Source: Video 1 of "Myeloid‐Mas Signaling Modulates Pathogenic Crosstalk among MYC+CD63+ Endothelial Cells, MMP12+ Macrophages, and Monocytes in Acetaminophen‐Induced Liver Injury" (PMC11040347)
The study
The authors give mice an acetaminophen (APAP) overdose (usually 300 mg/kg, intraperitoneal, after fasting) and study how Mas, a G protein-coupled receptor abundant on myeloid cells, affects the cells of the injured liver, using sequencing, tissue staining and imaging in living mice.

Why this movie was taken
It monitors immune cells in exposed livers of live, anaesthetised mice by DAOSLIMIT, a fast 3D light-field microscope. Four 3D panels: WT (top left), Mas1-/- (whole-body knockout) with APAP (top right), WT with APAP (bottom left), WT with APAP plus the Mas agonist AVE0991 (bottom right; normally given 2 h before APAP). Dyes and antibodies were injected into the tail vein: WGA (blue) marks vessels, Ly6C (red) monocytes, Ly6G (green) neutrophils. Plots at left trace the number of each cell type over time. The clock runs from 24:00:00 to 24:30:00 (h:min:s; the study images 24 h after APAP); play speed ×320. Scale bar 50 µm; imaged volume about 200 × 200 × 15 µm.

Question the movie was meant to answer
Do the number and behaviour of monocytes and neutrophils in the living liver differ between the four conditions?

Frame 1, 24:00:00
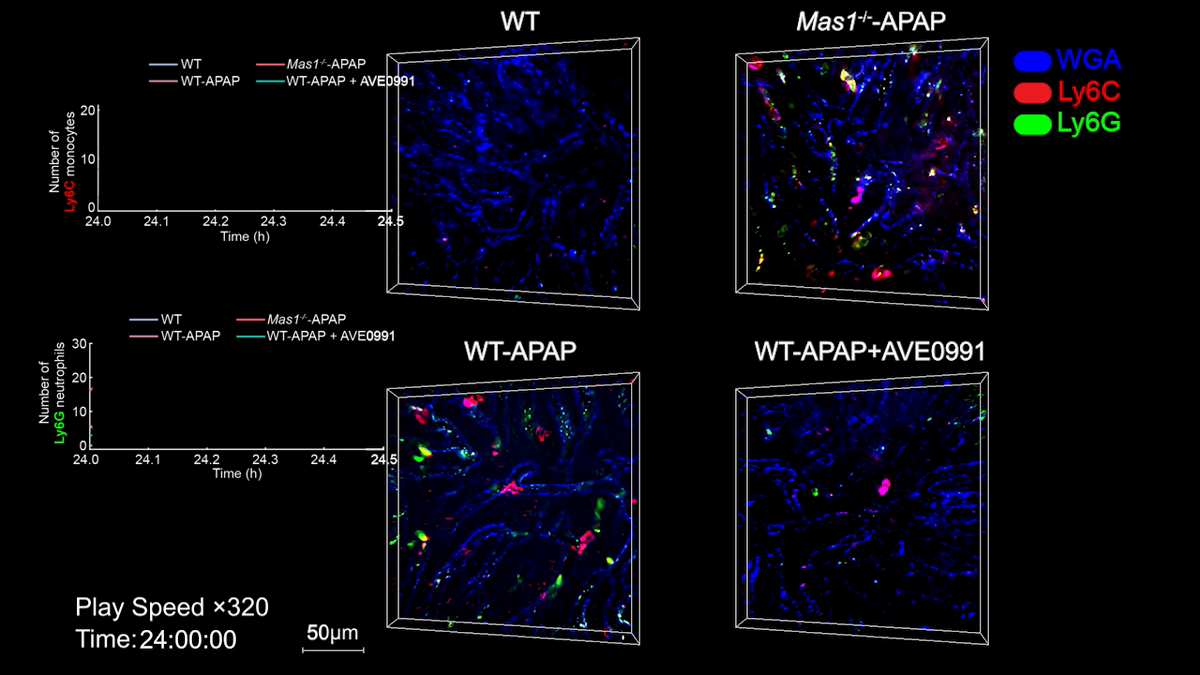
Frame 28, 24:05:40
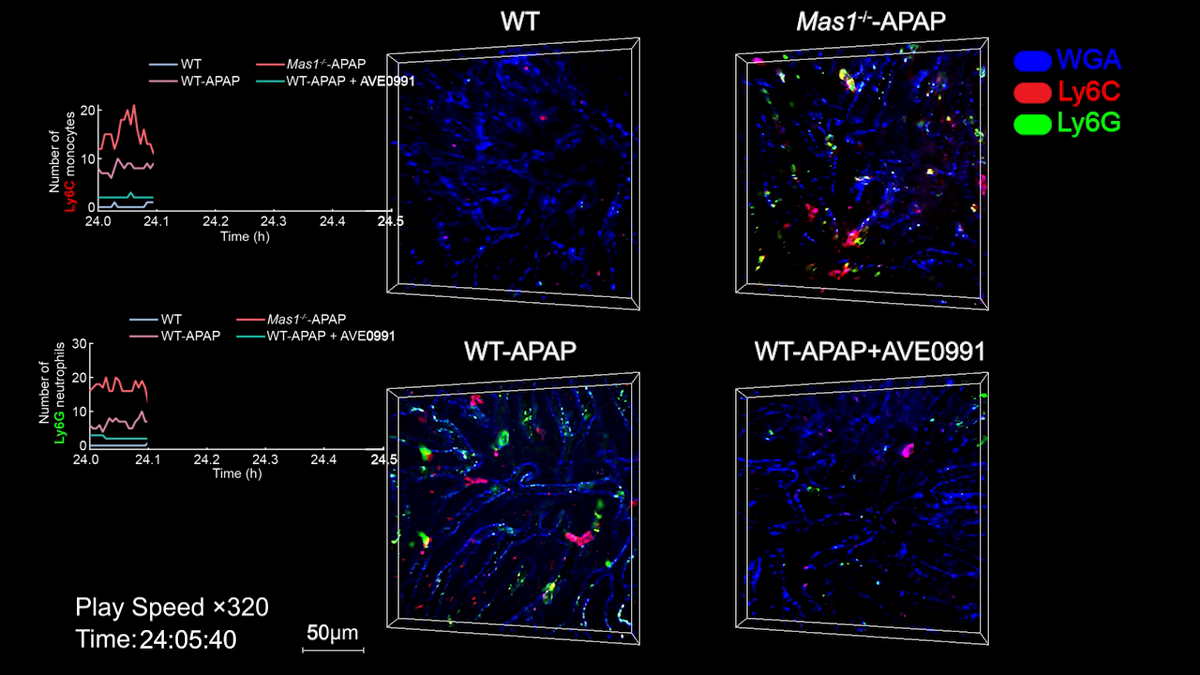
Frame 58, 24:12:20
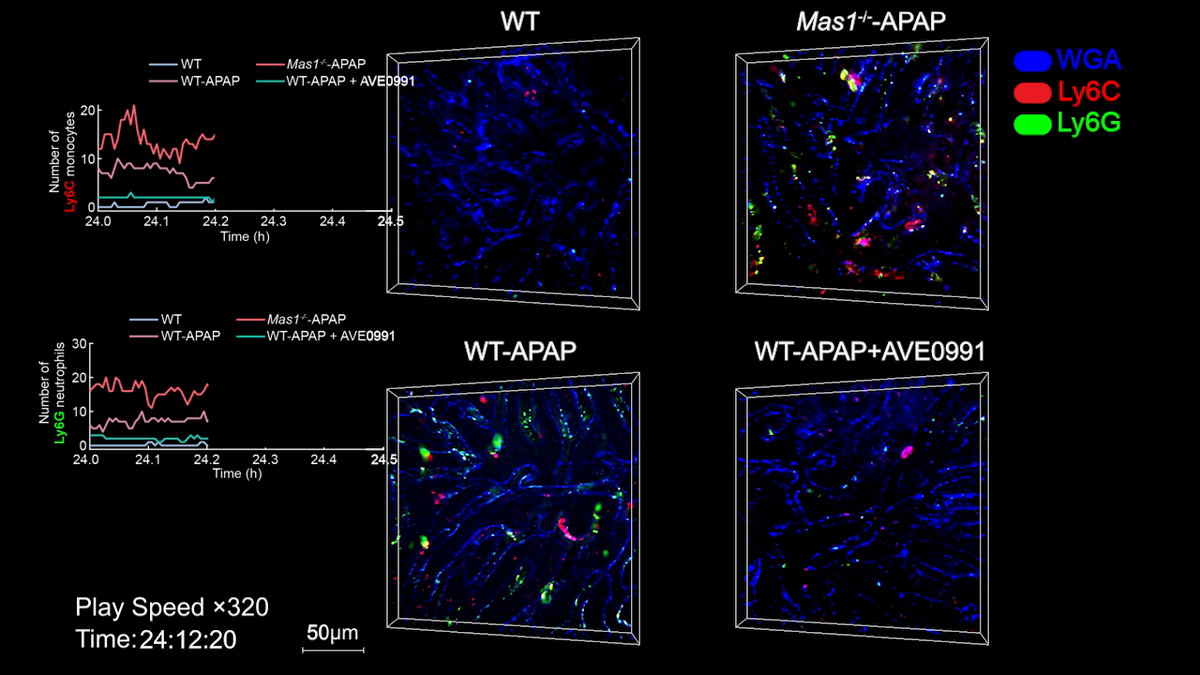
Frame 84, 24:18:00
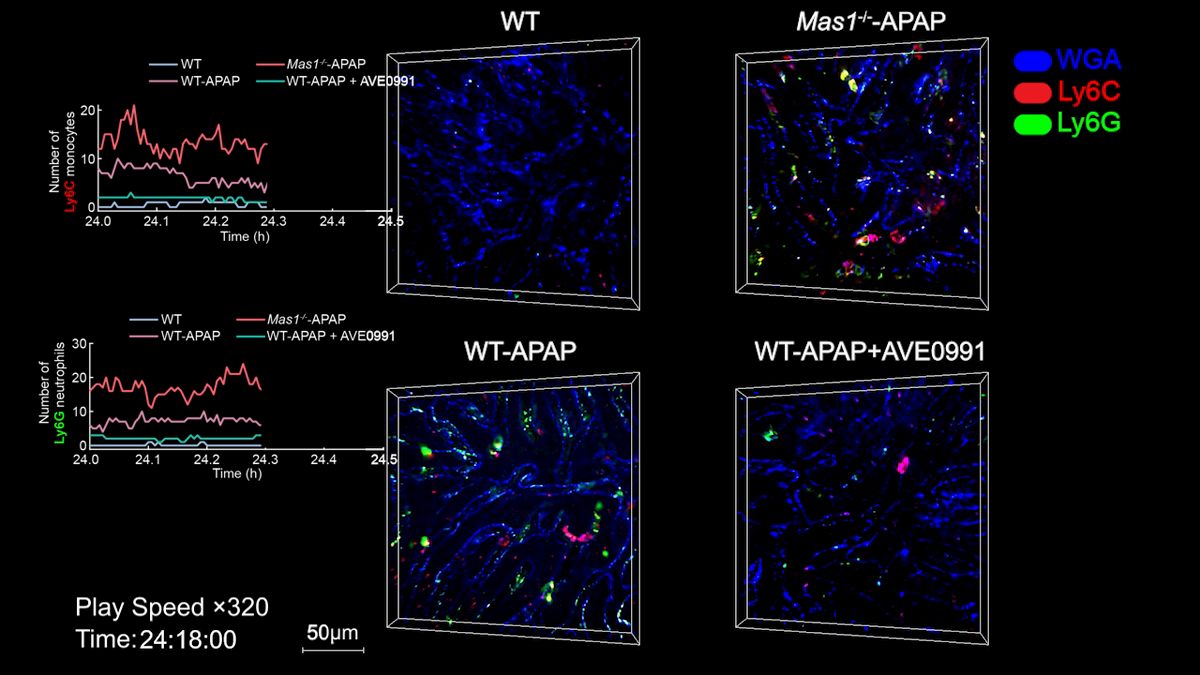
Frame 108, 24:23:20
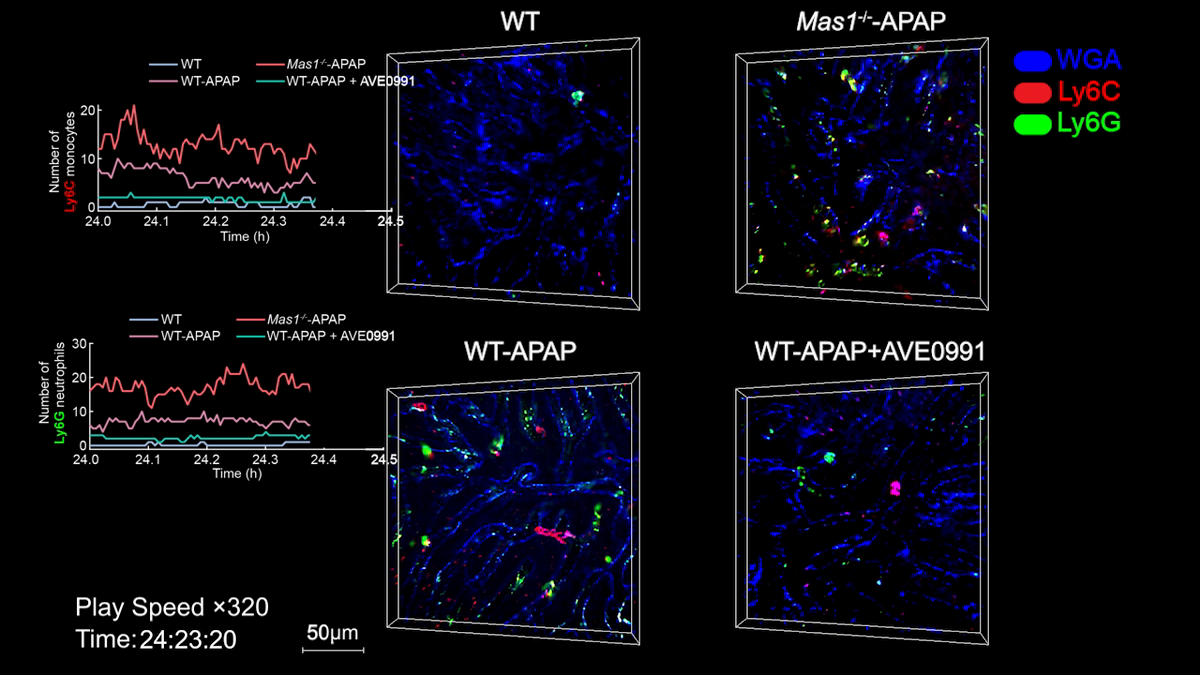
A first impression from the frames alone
Treated monocyte slows, reverses, goes back past its start, and keeps going. Seen: the Ly6C cell advances about 35 µm at roughly 6 µm/min, slows, and wavers at the far point until about 24:14:40. It then moves back, passes the level of its 24:00:00 position after about 24:23:20, and by 24:30:00 lies roughly 20 µm beyond it. The return is slower, about 3-4 µm/min by my estimate, and runs up to about 9 µm beside the outward track. My summary stopped at 'about 10 µm from its starting point' and missed the overshoot. Established: free blood flow would not carry a cell slowly both ways. Inference: this is a long two-way patrol along or beside a sinusoid, not a local wobble. The offset could mean the opposite wall, a neighbouring sinusoid or an extravascular path. Slowing before the turn suggests a lost or balanced cue, or a narrowing. Hairpin patrolling is usually linked to Ly6C-low monocytes, so it is notable in a Ly6C-bright cell. This is one cell, so no AVE0991 effect can be claimed.

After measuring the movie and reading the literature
One immune cell crawls up a vessel, then back
In one drug-treated, acetaminophen-exposed mouse liver, one Ly6C-stained cell crawled about 45 µm along what looks like a tiny blood vessel, paused, turned, and crawled back the same way past its starting point to a side branch.

What could not be tested comes first: the cell's depth, the direction of blood flow, and whether it is truly a Ly6C-high monocyte. The claim is therefore about one cell's path.

That path is clear. In the AVE0991-treated, acetaminophen-exposed liver, one bright Ly6C-stained cell makes a long hairpin journey. Tracked through the whole clock with vessel drift removed, it travels 44-51 µm outward, starting near 7 µm/min and slowing almost to rest by 24:08-24:11. It slips back about 9 µm, hesitates, and from about 24:15:40 returns at 4-5.5 µm/min. It passes its starting level at about 24:24:40 and ends 24-28 µm beyond. The first reader had the shape right but underestimated the outward distance and, slightly, the overshoot and return speed.

It is not drift: vessels moved about 5 px, the cell about 50. It is not a swapped cell: one candidate in every frame and no step above 7.4 µm per 20 s. Duplicate frames and the frozen rotation do not matter.

The reader left open the opposite wall, a neighbouring sinusoid or an extravascular path. With the cell masked, the mean vessel stain shows two lines around a dark lumen, and both legs lie between or close to them. The sideways offset, only near the start level, fits across it. The cell then reaches a junction. Luminal crawling is the best reading, about 75%. Against it, parts of either line are missing or faint, and this is a projection. The lumen seems to continue past the turn, so a dead end is unlikely; the cause of the turn is untested.

Reversal is neither general nor special to AVE0991. Of seven cell-sized Ly6C tracks, two reversed by more than 30 µm, one by about 17 µm at the box edge, and four did not. The second long reversal, in a Mas1f/f-APAP liver without AVE0991, runs back along one sinusoid, but that cell dims at the turn. The crowded panels were not tracked.

The paper does not describe this: the matching figure, S1E-F, shows stills and counts, as does the text. The behaviour is of a known kind: cells crawl in liver sinusoids at a mean of 7 µm/min irrespective of flow, and hairpins are a named track shape. Mildly notable is the label: in uninfected liver, cells bright for injected anti-Ly6C did not crawl. Display scaling and a single antibody prevent a firm contrast. This is a new instance of known patrolling, not evidence of a drug effect.

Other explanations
Probabilities are judgements, not measurements, and overlap between location and identity.
Tissue drift: about 5 px against about 50 px; under 2%.
A different cell swapped in: one candidate in all frames, steps under 7.5 µm; about 2%.
Passive to-and-fro with reversing flow: slow uneven speed, hesitation of minutes and shape change argue against it, but flow was not measured; about 3%.
Outside the vessel (space of Disse or between hepatocytes): projected tracks lie between WGA lines, depth unresolved and lines incomplete; about 18%.
Neighbouring sinusoid on the return: both tracks share one projected lumen; about 5%. It reaches a branch only at the end.
Ly6C-positive non-monocyte, such as a T or NKT cell (Ly6C on T cells is established knowledge; NKT cells patrol sinusoids at 16.5 µm/min): one antibody cannot exclude it; about 15%.
AVE0991 effect: n = 1 cell, and 1 reversal in a liver without AVE0991; no support.

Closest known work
Nearest, PMC4072804 (opened): CX3CR1-GFP cells crawl in mouse liver sinusoids with complex tracks, independent of flow, 2-21 (mean 7) µm/min. Same: place, speed, manner. Differs: uninfected or schistosome-infected liver; in uninfected liver cells bright for injected anti-Ly6C did not crawl, while unlabelled ones did. What is left as new: a Ly6C-stained cell making a hairpin in a sinusoid of an acetaminophen-exposed liver, in 1 clear and 1 less certain cell.
PMC5742122 (opened): review; hairpins, loops and waves are named track shapes of non-classical monocytes; inflamed kidney about 7.5 µm/min, confinement about 0.3. Differs: subset and vessels.
PMC8485030 (opened): review; flow-independent patrolling in microvessels; NKT cells in liver sinusoids.
PMC3898614 (opened): steady-state crawling monocytes lack detectable Ly6C; kidney, skin, mesentery.
PMC5821889 (opened): patrolling MHCII+ cells in glomeruli; not liver.
PMC10945343 (abstract only): motility of CX3CR1+ cells in fibrotic liver.
PMC1073691 (NKT patrol of sinusoids): not available to open.

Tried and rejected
First tracking crop cut off the cell at its far point; replaced. Depth from the frozen rotation: viewed, not obtained. The automated linker split the Video 3 cell and some of its drift shifts are unreliable, so the cell was re-tracked from a seed; Video 3 distances are approximate. Linker control: it recovers the AVE0991 cell with 46.5 µm there-and-back. Dead end or narrowing at the turn: no sign. Reversal as a general behaviour of tracked Ly6C cells: rejected, 4 of 7 showed none. Searches for Ly6C-high crawling in injured liver found no direct match; closed-access papers were not reached.

